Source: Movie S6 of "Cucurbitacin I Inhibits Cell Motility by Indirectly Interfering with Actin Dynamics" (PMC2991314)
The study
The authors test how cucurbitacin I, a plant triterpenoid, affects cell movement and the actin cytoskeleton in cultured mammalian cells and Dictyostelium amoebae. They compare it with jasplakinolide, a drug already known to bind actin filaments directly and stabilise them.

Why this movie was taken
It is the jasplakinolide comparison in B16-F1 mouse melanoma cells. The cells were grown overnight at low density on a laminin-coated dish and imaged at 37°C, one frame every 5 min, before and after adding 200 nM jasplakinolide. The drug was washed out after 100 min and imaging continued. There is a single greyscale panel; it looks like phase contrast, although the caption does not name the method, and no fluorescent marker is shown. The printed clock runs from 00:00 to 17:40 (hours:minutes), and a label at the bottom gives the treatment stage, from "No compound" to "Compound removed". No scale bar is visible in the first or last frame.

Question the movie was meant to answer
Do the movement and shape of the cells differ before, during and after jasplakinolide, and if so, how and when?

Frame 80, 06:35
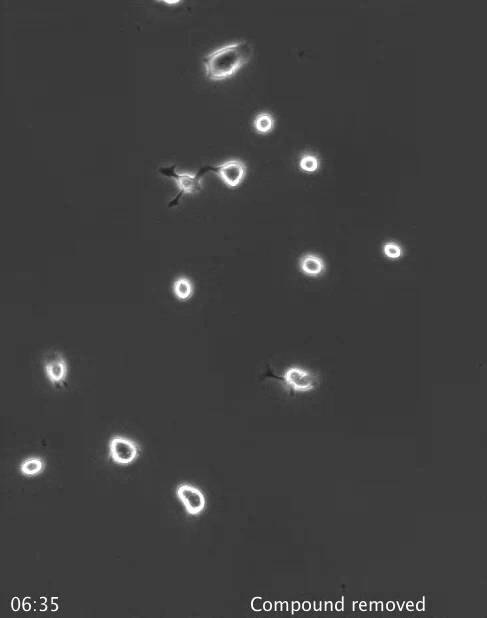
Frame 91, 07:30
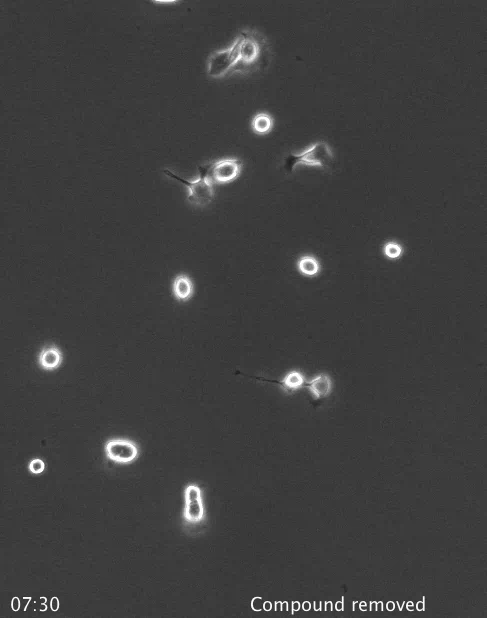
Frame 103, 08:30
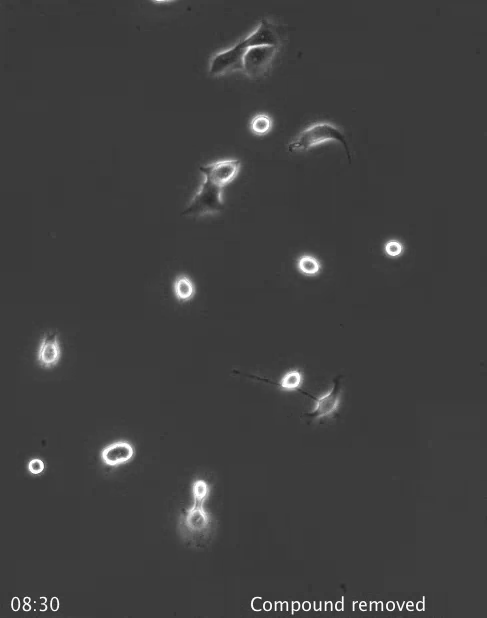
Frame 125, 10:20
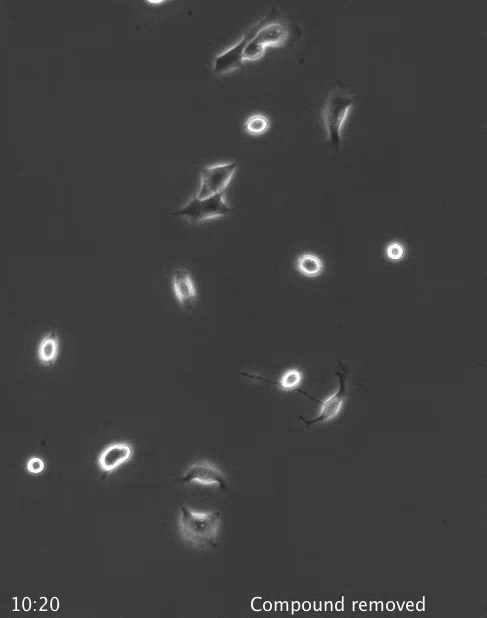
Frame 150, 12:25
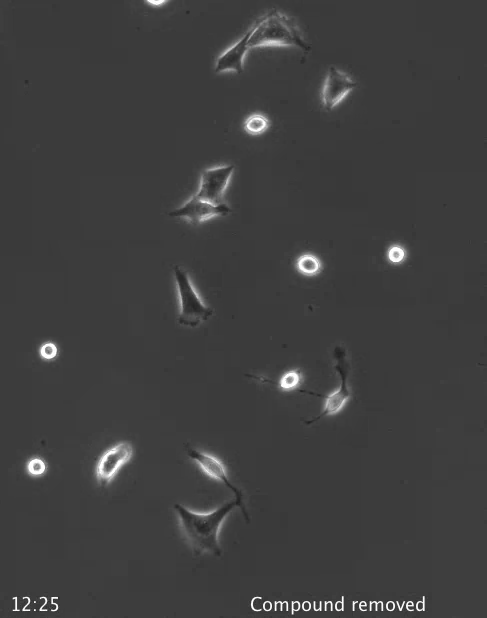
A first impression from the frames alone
Three compact bodies resolve into linked pairs in the same post-washout window, and one link lasts to the end. Seen: between about 06:00 and 08:30 three separate bodies become dumbbells or pairs with a narrow link. The lowest link becomes a thread and is gone by 09:45, but the lower-right thread holds to 17:40. The lowest pair already looked double before drug, and the uppermost body had a round refractile lobe at 00:00. The lower-right cell looked like one round cell throughout the untreated period. Established: actin drugs including jasplakinolide can disturb cytokinesis, and cells with failed division can be torn apart by opposing traction (cytofission). Inference: at least the lower-right pair could be delayed abscission, or traction splitting of a cell that failed cytokinesis under drug, not just two neighbours letting go. No mitotic figures or nuclei are resolved, so confidence is low.

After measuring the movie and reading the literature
Rounded cell clumps re-open, leaving a thread
After an actin drug was washed out, three compact blobs of melanoma cells opened into two lobes each; two of the three were already two-lobed and double-sized, so probably touching cells moving apart, while the third could be either that or one cell splitting.

First, the limits. Phase contrast shows neither nuclei nor cell boundaries inside a compact body, and nothing is known of these cells before 00:00. The tests that would separate a dividing cell from parting neighbours cannot be run on this movie.

Jasplakinolide makes B16-F1 cells stop and round up; after washout they spread and crawl again. The first reader saw three bodies open into pairs and suggested late division or tearing of undivided cells. All 3 of 3 bodies do become two-lobed, and 2 of 3 draw out a thread. The lower-right link is measurable in 12 of 12 windows to the last frame, though late on the other cell's edge lies close.

Two of the three have an ordinary reading. The uppermost and lowest bodies already showed two lobes before drug, and when compact they measure 1.67 and 1.89 times the median of eight single bodies. A smooth outline does not mean one cell: the lower-left body, two-lobed before drug, becomes a smooth oval. In Movie S2, two cells seen apart before drug compact under cucurbitacin into what looks like one ring, then reopen as a dumbbell with a thread and separate. That is one event, and shows only that neighbours can produce this picture.

The lower-right body is not settled. For neighbours: a crescent lobe beside the ring before drug, the S2 likeness, and a tail and thread nearly in line across the round cell. Against: it is only 1.34 times a single body, above 8 of 8 singles but far below the 1.8-2.0 of the known S2 pair. That fits one large cell, two small sisters or two overlapping cells. Size after splitting does not help. The left lobe is as big as rounded singles in the same frames, but two singles also swelled, so a half-cell that swelled equally would match.

I put touching cells at about 85% for the uppermost and lowest bodies and about 50% for the lower-right one, with cytofission and delayed abscission about 20% each (inference). That traction does the separating is inferred from the crawling lobe and untested.

The text sections and Figure 8 examined describe rounding and recovery, not pairs or threads. A review already notes that tethers left by parting cells resemble cytokinetic bridges. What is new is this instance, with one unresolved cell. A nuclear marker and tracking from hours before drug would decide it.

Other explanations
1. Traction splitting (cytofission) of one large or binucleate cell. For, lower-right only: one ring at frames 44-74, 1.34x single size, the only one of the three well below double. Against: crescent lobe before drug; an S2 lookalike made from two known cells; no mitosis or furrow seen in frames viewed. About 20% for lower-right, 5% for the others.
2. Delayed abscission of sisters joined before 00:00. For, lower-right: rounded with a second lobe at the start, and two small new sisters would give intermediate size; long-lived straight thread. Against: no lineage, no midbody resolved; S2 gives the same link without division being seen. About 20% for lower-right, 10% for lowest.
3. Shedding of a fragment without a nucleus. Against: both pieces stay cell-sized and are spread with processes at 213. About 5%.
4. Tunnelling nanotube left when touching cells part: overlaps the best explanation; open continuity is untested.
5. Artefact (focus, compression, repeated frames): gradual over many frames and thread depth many background sd. Under 2%.

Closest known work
Nearest paper opened: PMC6997949 (passages), a review saying that a tube can be left as a tether when two attached cells dislodge, and that this resembles an intercellular bridge from incomplete cytokinesis. Same: thread between parting cells and the same ambiguity. Different: no actin-drug washout; open continuity not tested here. Left as new: only this instance, in B16-F1 cells recovering from jasplakinolide.
PMC4910772 (passages): live imaging of cytokinesis blocked by nanotube fibres, giving binucleate cells. Different: mitosis observed and chromosomes labelled.
PMC5735089 (abstract): detached Dictyostelium cells furrow but fail final abscission. Different organism, division observed.
PMC9323417 (abstract): an actin-binding ruthenium complex interferes with late-stage cytokinesis. Different drug.
PMC2991314 Movie S2 (opened): same cells, different drug; a known two-cell body reopens with a thread. Closest match in morphology, not in relative size.
No paper on bodies reopening after jasplakinolide washout turned up.

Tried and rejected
Mis-centred crops of the lower-right body, replaced by a check. Automatic column-minimum thread trace jumped off the thread, replaced by a ridge search along hand-read end points. Ellipse volumes dropped because halo and recovery spreading inflate them. The claim that full-size lobes after splitting favour two cells was withdrawn after comparison with same-time singles. The S2 size reference pools all rounded bodies and may include some doubles, so its ratio is approximate. Mitoses and S2 pair events were not counted exhaustively. The last S2 frame looks like an early one despite a late clock; only S2 frames 1-165 were used as evidence. Cytofission searches returned mostly unrelated work.

